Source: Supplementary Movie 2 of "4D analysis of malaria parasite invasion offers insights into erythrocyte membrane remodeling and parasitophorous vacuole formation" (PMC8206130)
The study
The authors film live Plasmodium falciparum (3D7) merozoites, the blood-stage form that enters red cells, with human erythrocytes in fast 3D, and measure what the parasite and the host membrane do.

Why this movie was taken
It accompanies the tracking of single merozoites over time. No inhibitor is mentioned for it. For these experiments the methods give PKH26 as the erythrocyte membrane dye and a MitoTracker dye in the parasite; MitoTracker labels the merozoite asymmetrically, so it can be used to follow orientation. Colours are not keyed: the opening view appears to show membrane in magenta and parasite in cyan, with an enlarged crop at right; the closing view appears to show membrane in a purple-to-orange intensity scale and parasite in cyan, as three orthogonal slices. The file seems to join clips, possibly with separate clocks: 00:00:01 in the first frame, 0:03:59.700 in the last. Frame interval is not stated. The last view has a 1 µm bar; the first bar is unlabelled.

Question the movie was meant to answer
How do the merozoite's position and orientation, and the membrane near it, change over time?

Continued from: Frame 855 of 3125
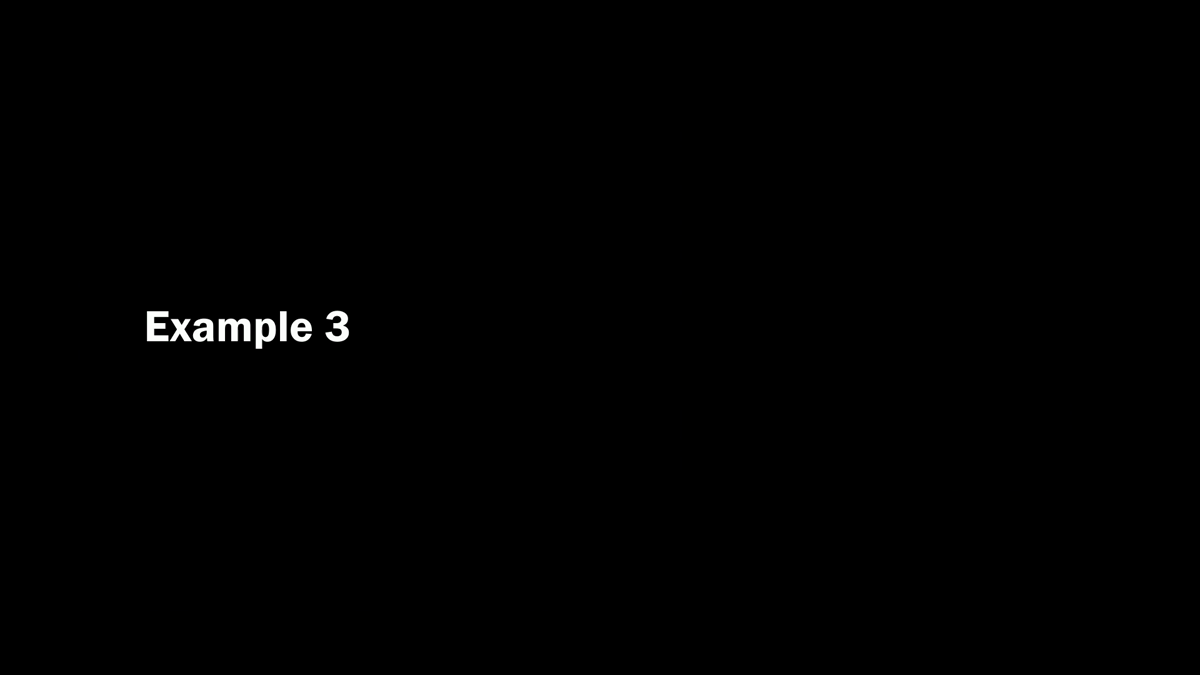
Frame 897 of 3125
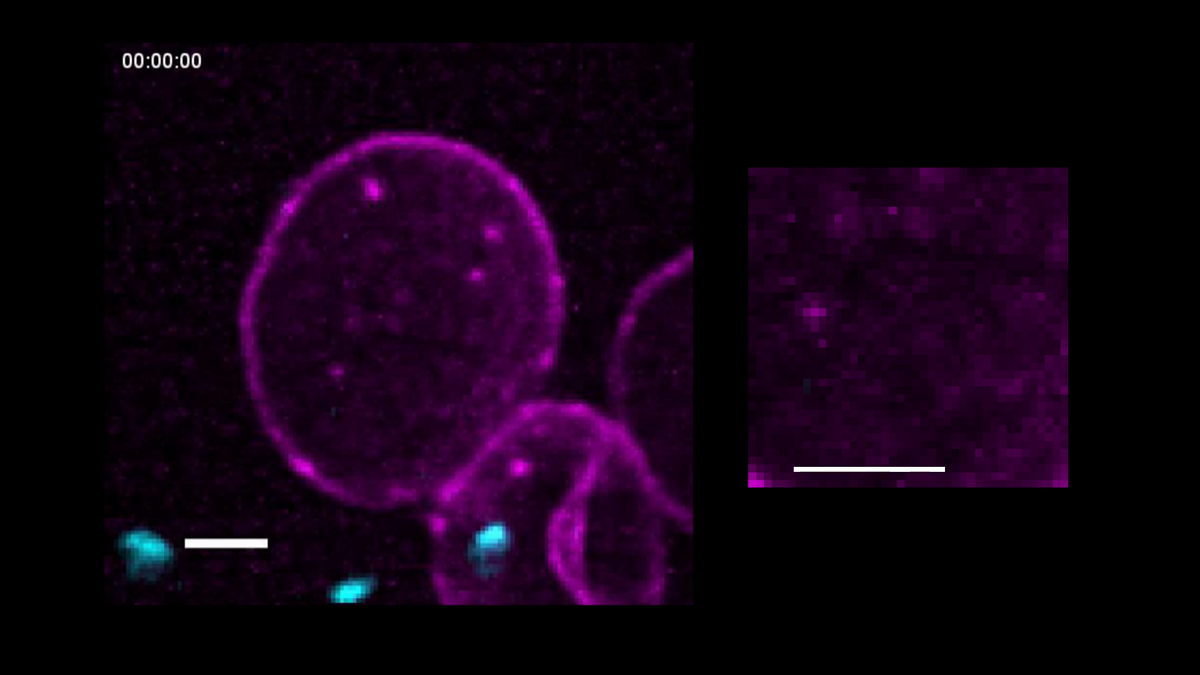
The third encounter opens before invasion, on its own clock at 0 s. The probable host is the large erythrocyte, since the enlarged view covers part of its face, yet no merozoite is there. Its PKH26-labelled rim is smooth and free of spikes, so any later echinocytosis can be timed from a clean baseline. The few PKH26 puncta within its outline are already present, probably small membrane vesicles or dye aggregates, so they should not be read later as products of entry.

Three MitoTracker-labelled merozoites lie nearby: two outside the red cells and one within the outline of the adjoining erythrocyte. That one has a bright end facing the large cell and a fainter body trailing away, showing the asymmetry needed to track orientation. No PKH26 ring surrounds it, so it may be lying on that cell's surface rather than inside. Which of these parasites will invade, if any, cannot be told yet.

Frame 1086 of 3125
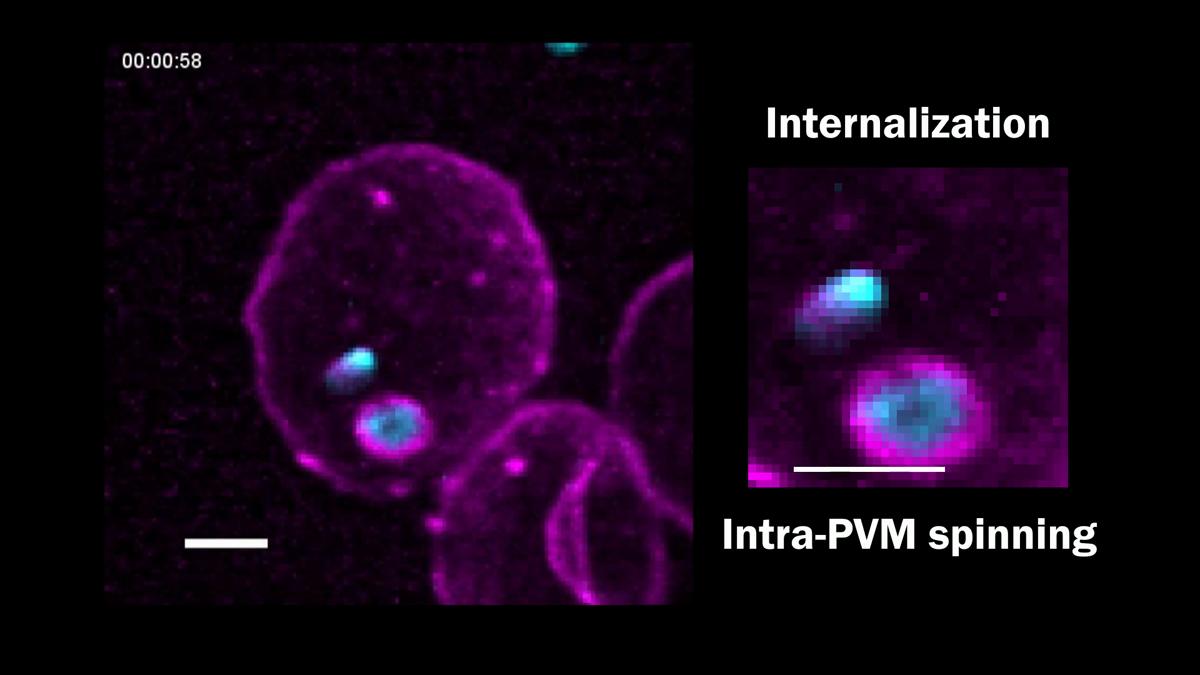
The erythrocyte has taken in one merozoite and is now admitting a second, so the first entry did not make this cell refractory. From about 9 to 13 s, a PKH26 cup forms around the first parasite's faint end near the neighbouring red cell while its MitoTracker-rich end trails outside, again consistent with apical-first entry and the mitochondrion trailing. The cup becomes a complete outline by about 22 s, so wrapping takes roughly 10 s, though sealing is unresolved. By 27 s MitoTracker has left its trailing position, and the vacuole is oval at 29 s and round at 39 s, as expected if a tight membrane follows a turning, tilting ovoid parasite. Several other merozoites touch or pass the cell during this entry and move on without invading.

The second invader's bright end faces away from the vacuole at 50 s, points toward it at 54 s and has turned away on the opposite side by 56 s, when PKH26 gathers around its faint end. It probably reoriented on the surface before starting entry.

The host gains a point on its flank by about 20 s and its rim is slightly angular by 29 s while neighbours stay smooth. This mild change overlaps the first entry, well before the lag seen in the earlier cells, so it is not yet the spiking of echinocytosis.

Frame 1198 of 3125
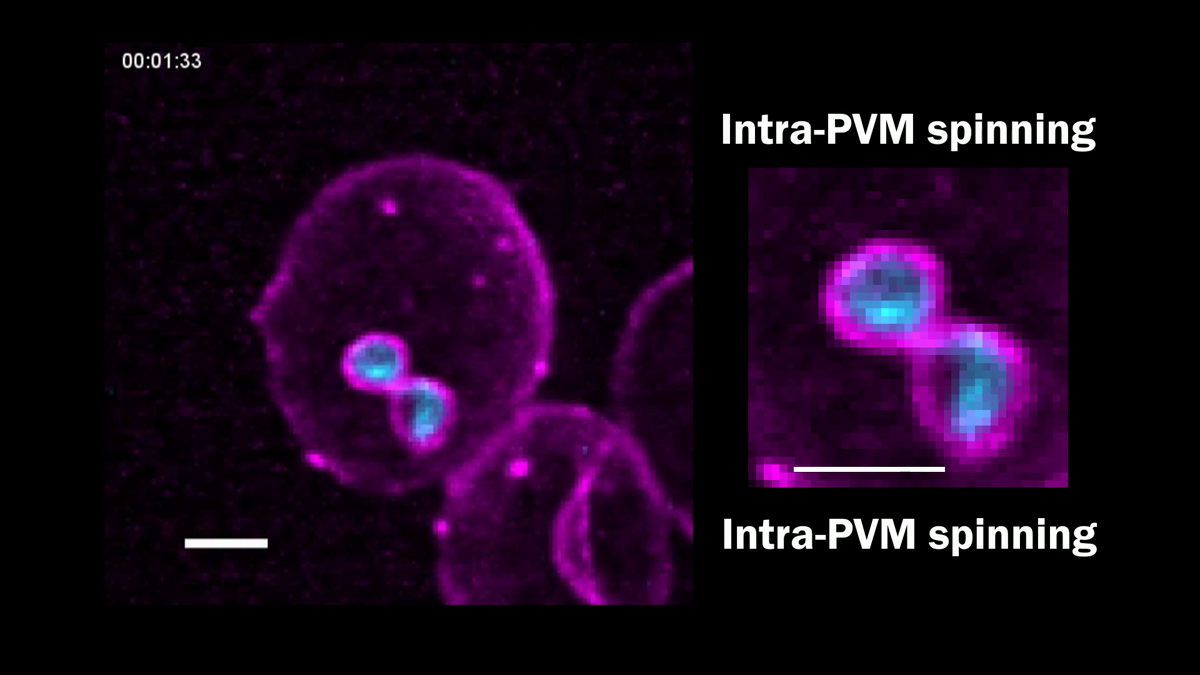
The second merozoite completes entry and begins turning only afterwards. By 1:02 to 1:04 PKH26 surrounds most of it, about 6 to 8 s after membrane first gathered at its faint end. Its MitoTracker-rich end then points the same way through 1:17, overlapping PKH26 there, as expected if the tight junction grips the trailing end while the vacuole closes. By 1:19 MitoTracker has swung away, by 1:24 it lies on the opposite side, and by 1:33 it is at the end nearest the first vacuole. The parasite is thus held for about 15 s after wrapping and then released; probably the junction's loss frees residual motor activity to rotate it, though sealing itself is not resolved.

The first merozoite keeps turning through that pause. The two vacuoles touch at 1:04, separate, and meet again by 1:33 with distinct outlines, so they move relative to each other and there is no sign of fusion.

The erythrocyte keeps one point on its flank but is otherwise round. Two parasites have not yet produced the spikes seen in the second host.

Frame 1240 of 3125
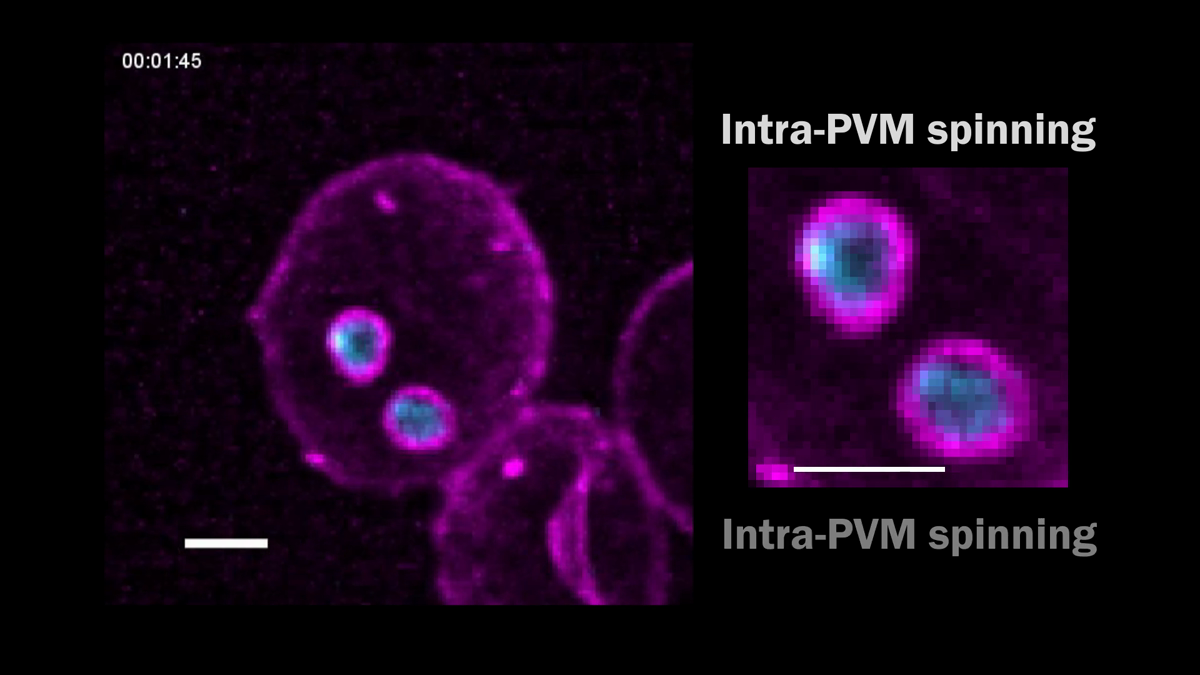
Both merozoites keep turning independently, each inside its own vacuole. In the parasite nearer the adjoining red cell, MitoTracker lies along the upper and far flanks at 1:38, then almost opposite by 1:39, so it can reorient within a second or two. It becomes diffuse at 1:43 and 1:45, which could mean a tilt or a pause. The other parasite's bright side swings back and forth before reaching the outer flank by 1:45, so its motion is not a steady one-way spin. Their unsynchronised turns favour each parasite's own motor activity, probably residual actomyosin, over movement of the host cell.

The vacuoles separate by 1:36, come close at 1:42 and part again by 1:45, each with a complete PKH26 outline, so their contact was transient. They move freely relative to each other, but sealing from the surface is unresolved.

The erythrocyte stays rounded with its single flank point; a faint tag on the opposite rim is too slight to call echinocytosis.

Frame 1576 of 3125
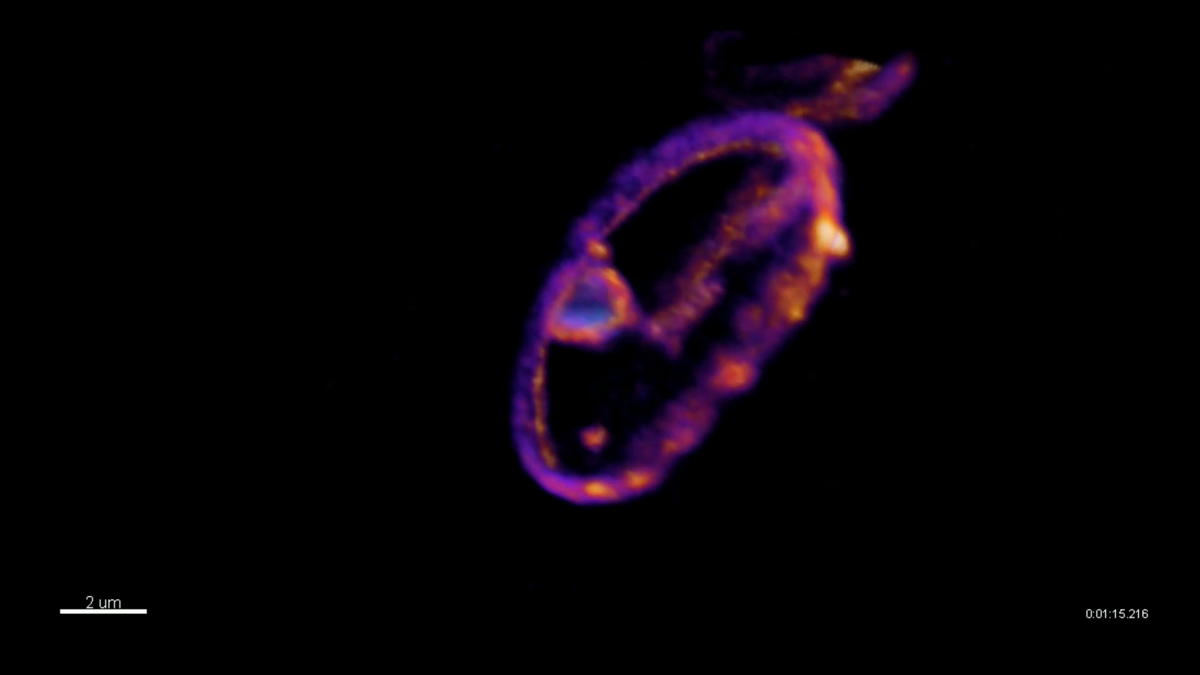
This three-dimensional view, on a new clock, shows a merozoite crossing and entering an erythrocyte from the side. Although labelled a fourth example, the host is evidently the first erythrocyte again, turned half-way round: it has the same beaded rim on one side, streak-like dimple, single bright punctum and touching neighbour, and the parasite again comes, leaves and returns. It is therefore a second look at one invasion, not an independent one.

At 3 and 20 s the parasite lies within the cell's outline without a PKH26 ring, and in between it leaves the cell; once the view tilts, by 21 to 28 s, it stands outside on the broad face, touching the membrane. This directly supports my reading that a ringless parasite inside the outline may be external. The cell's apparent elongation comes from the tilt.

From about 34 s PKH26 cups the inward part while the MitoTracker-rich end faces outward, again fitting apical-first, probably actomyosin-driven entry with the mitochondrion trailing. By about 42 s PKH26 nearly encloses the parasite and by 52 s it is a ring, so wrapping takes about 10 s. At 1:15 MitoTracker lies toward a different flank, consistent with post-entry turning.

The vacuole, now angular, remains pressed against the surface, so sealing is unresolved; the membrane nub beside it predates entry and need not be a neck.

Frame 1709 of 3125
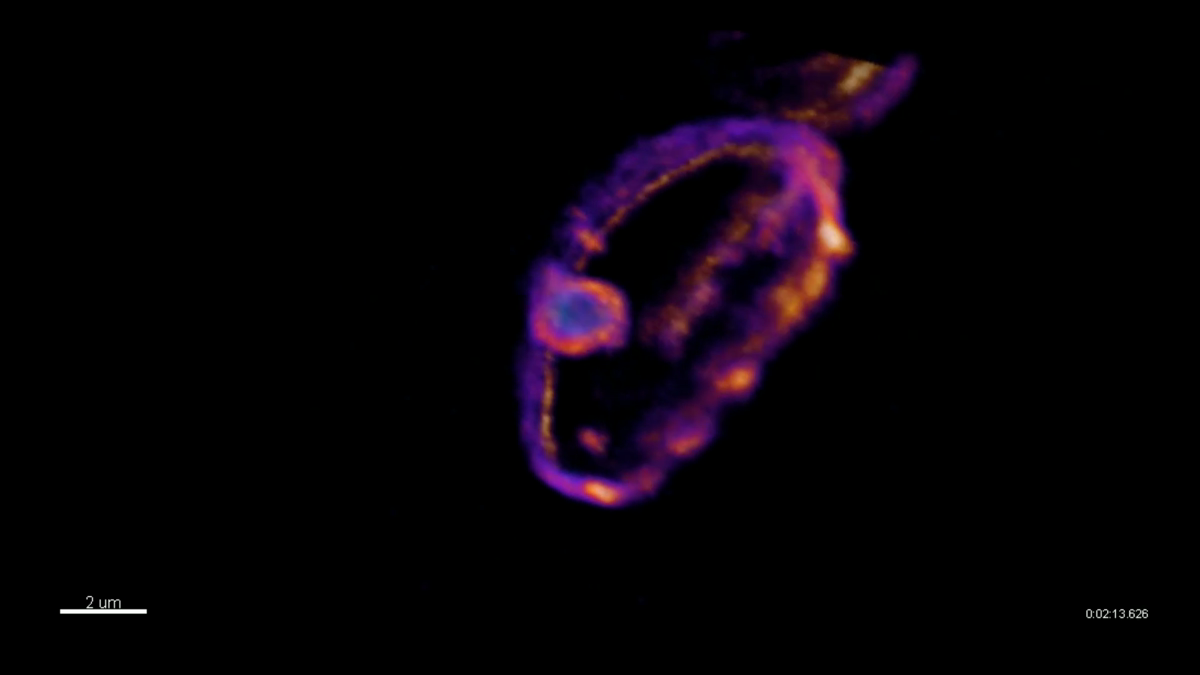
The merozoite keeps reorienting inside a vacuole that stays docked at its entry site, and its movement probably reshapes the vacuole. MitoTracker is strongest along the lower, inward-facing flank at 1:15, 1:35, 1:53 and 2:03, diffuse at 1:25, 1:45 and 2:13, and on the opposite, upper flank near 1:44 and 1:58. It therefore leaves and returns to the same flank rather than holding one pose, as repeated turning would produce, though these moments cannot give a direction or rate.

The PKH26 outline projects a corner into the cell at 1:25, rounds at 1:35, is angular again by 1:45 and becomes a blunt oval at 2:13. A tight, pliable vacuole moulded around an ovoid parasite, probably driven by residual actomyosin, would do this. Its outer side still merges with the erythrocyte membrane, so attachment and close apposition remain indistinguishable.

About 80 to 90 s after enclosure, this cutaway shows no obvious new spikes, and its far-side bumps were already present. The same erythrocyte's full outline, seen earlier, grew angular and raised a projection over a similar span, so their absence here probably reflects the tilted cutaway and is not evidence that echinocytosis failed.

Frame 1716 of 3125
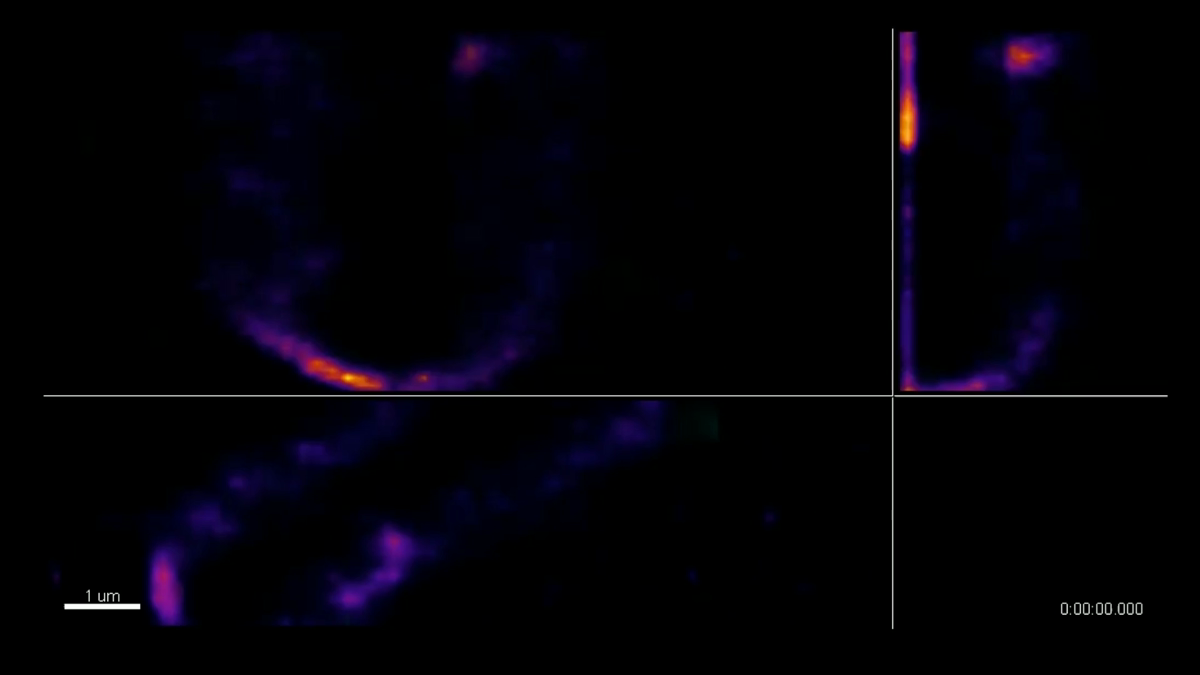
The side-on view stops at 2:13 with the parasite still in its PKH26-labelled vacuole against the erythrocyte surface, and the clock restarts at 0 s in thin orthogonal sections. The missing vacuole therefore reflects an edit, not parasite loss or exit. The example was announced as both three-dimensional and orthogonal views, so this is the same infection shown again from before entry, and it should not be counted as another one.

The erythrocyte is not yet invaded here: one section shows its curved rim, and another shows two roughly parallel membrane bands about 1.5 to 2 µm apart, plausibly its opposing faces. No PKH26 ring is present, and only a trace of possible parasite signal lies beside one band, too faint to call a merozoite. The bright membrane patches already present could be folds or dye aggregates, not responses to a parasite.

Thin sections avoid the depth overlap that left vacuole sealing unresolved, so a clear gap or a persistent neck between vacuole and surface would now be more informative.

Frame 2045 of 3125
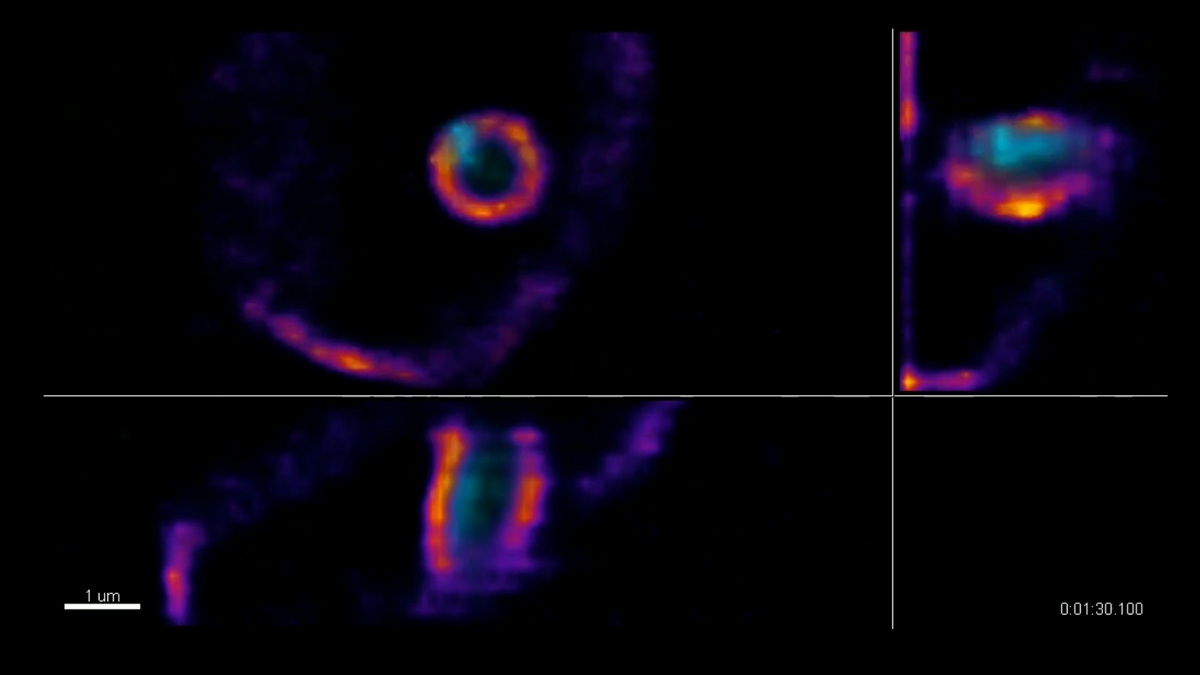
The merozoite invades and then turns inside a vacuole made visibly from host membrane. At about 20 s it touches the broad face end-on from outside. From about 32 s a PKH26 cup holds its inward part while the MitoTracker-rich end trails outward, and by 42 s PKH26 surrounds it in cross-section, so wrapping takes only about 10 s. This is the entry already seen side-on, at the same clock times, now resolved in section.

The MitoTracker-rich side stays on one flank from 39 s to about 50 s, then moves toward the inner end by 56 s, to a nearly opposite flank by 1:01 and back again by 1:08. The parasite therefore keeps its entry orientation for several seconds after being wrapped and starts turning only later, as if first held at the junction. MitoTracker mostly runs lengthwise, which favours rotation about the parasite's long axis, probably through residual actomyosin activity.

The vacuole's side walls are now clearly separated from the erythrocyte rim, but its outer end still meets the host face. A tube open at that end would also give a ring in cross-section, and its ends are faint, so sealing remains unresolved. No spikes appear on the host within these sections.

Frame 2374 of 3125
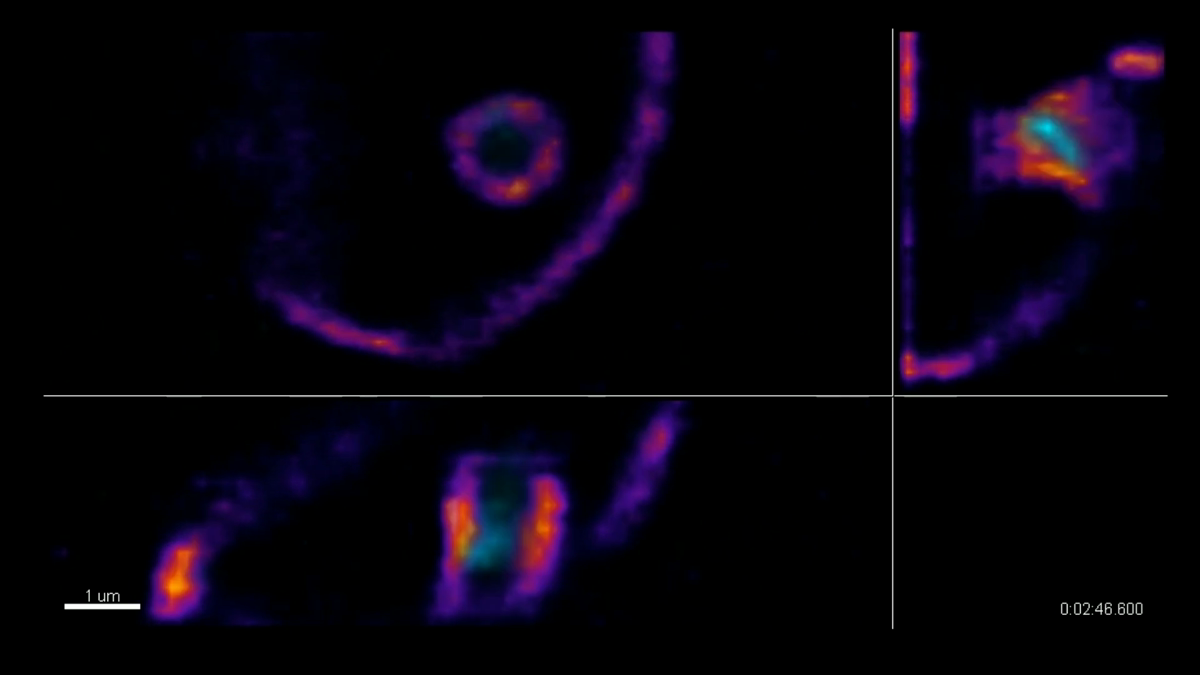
The merozoite is still reorienting inside its vacuole nearly two minutes after enclosure, but it now tilts as well as turns. MitoTracker runs along one flank at 1:30, crosses obliquely at 1:53 and returns to the flank at 2:00. The same alternation continues: flank at 2:16, oblique by 2:20, toward the inner end at 2:28, flank again at 2:45 and oblique at 2:46. My reading of rotation mainly about the long axis was too narrow, and there is no sign of motor activity fading, since poses change within a few seconds and recur.

The vacuole changes with the parasite. It stays roughly round in cross-section, but in side view its ends alternate between flared, pointed and blunt. PKH26 closes the surface-facing end in section at 2:00, 2:16 and 2:45, each time while MitoTracker lies along the flank, and that end looks open between. A pliable membrane pushed by a tilting body and cut at changing angles would do this. The recurring cap favours a closed vacuole, but poor axial resolution and the adjacent host face mean sealing is still not proven.

The erythrocyte's rim stays smooth in these sections; its brightness changes probably reflect the cell shifting through them.

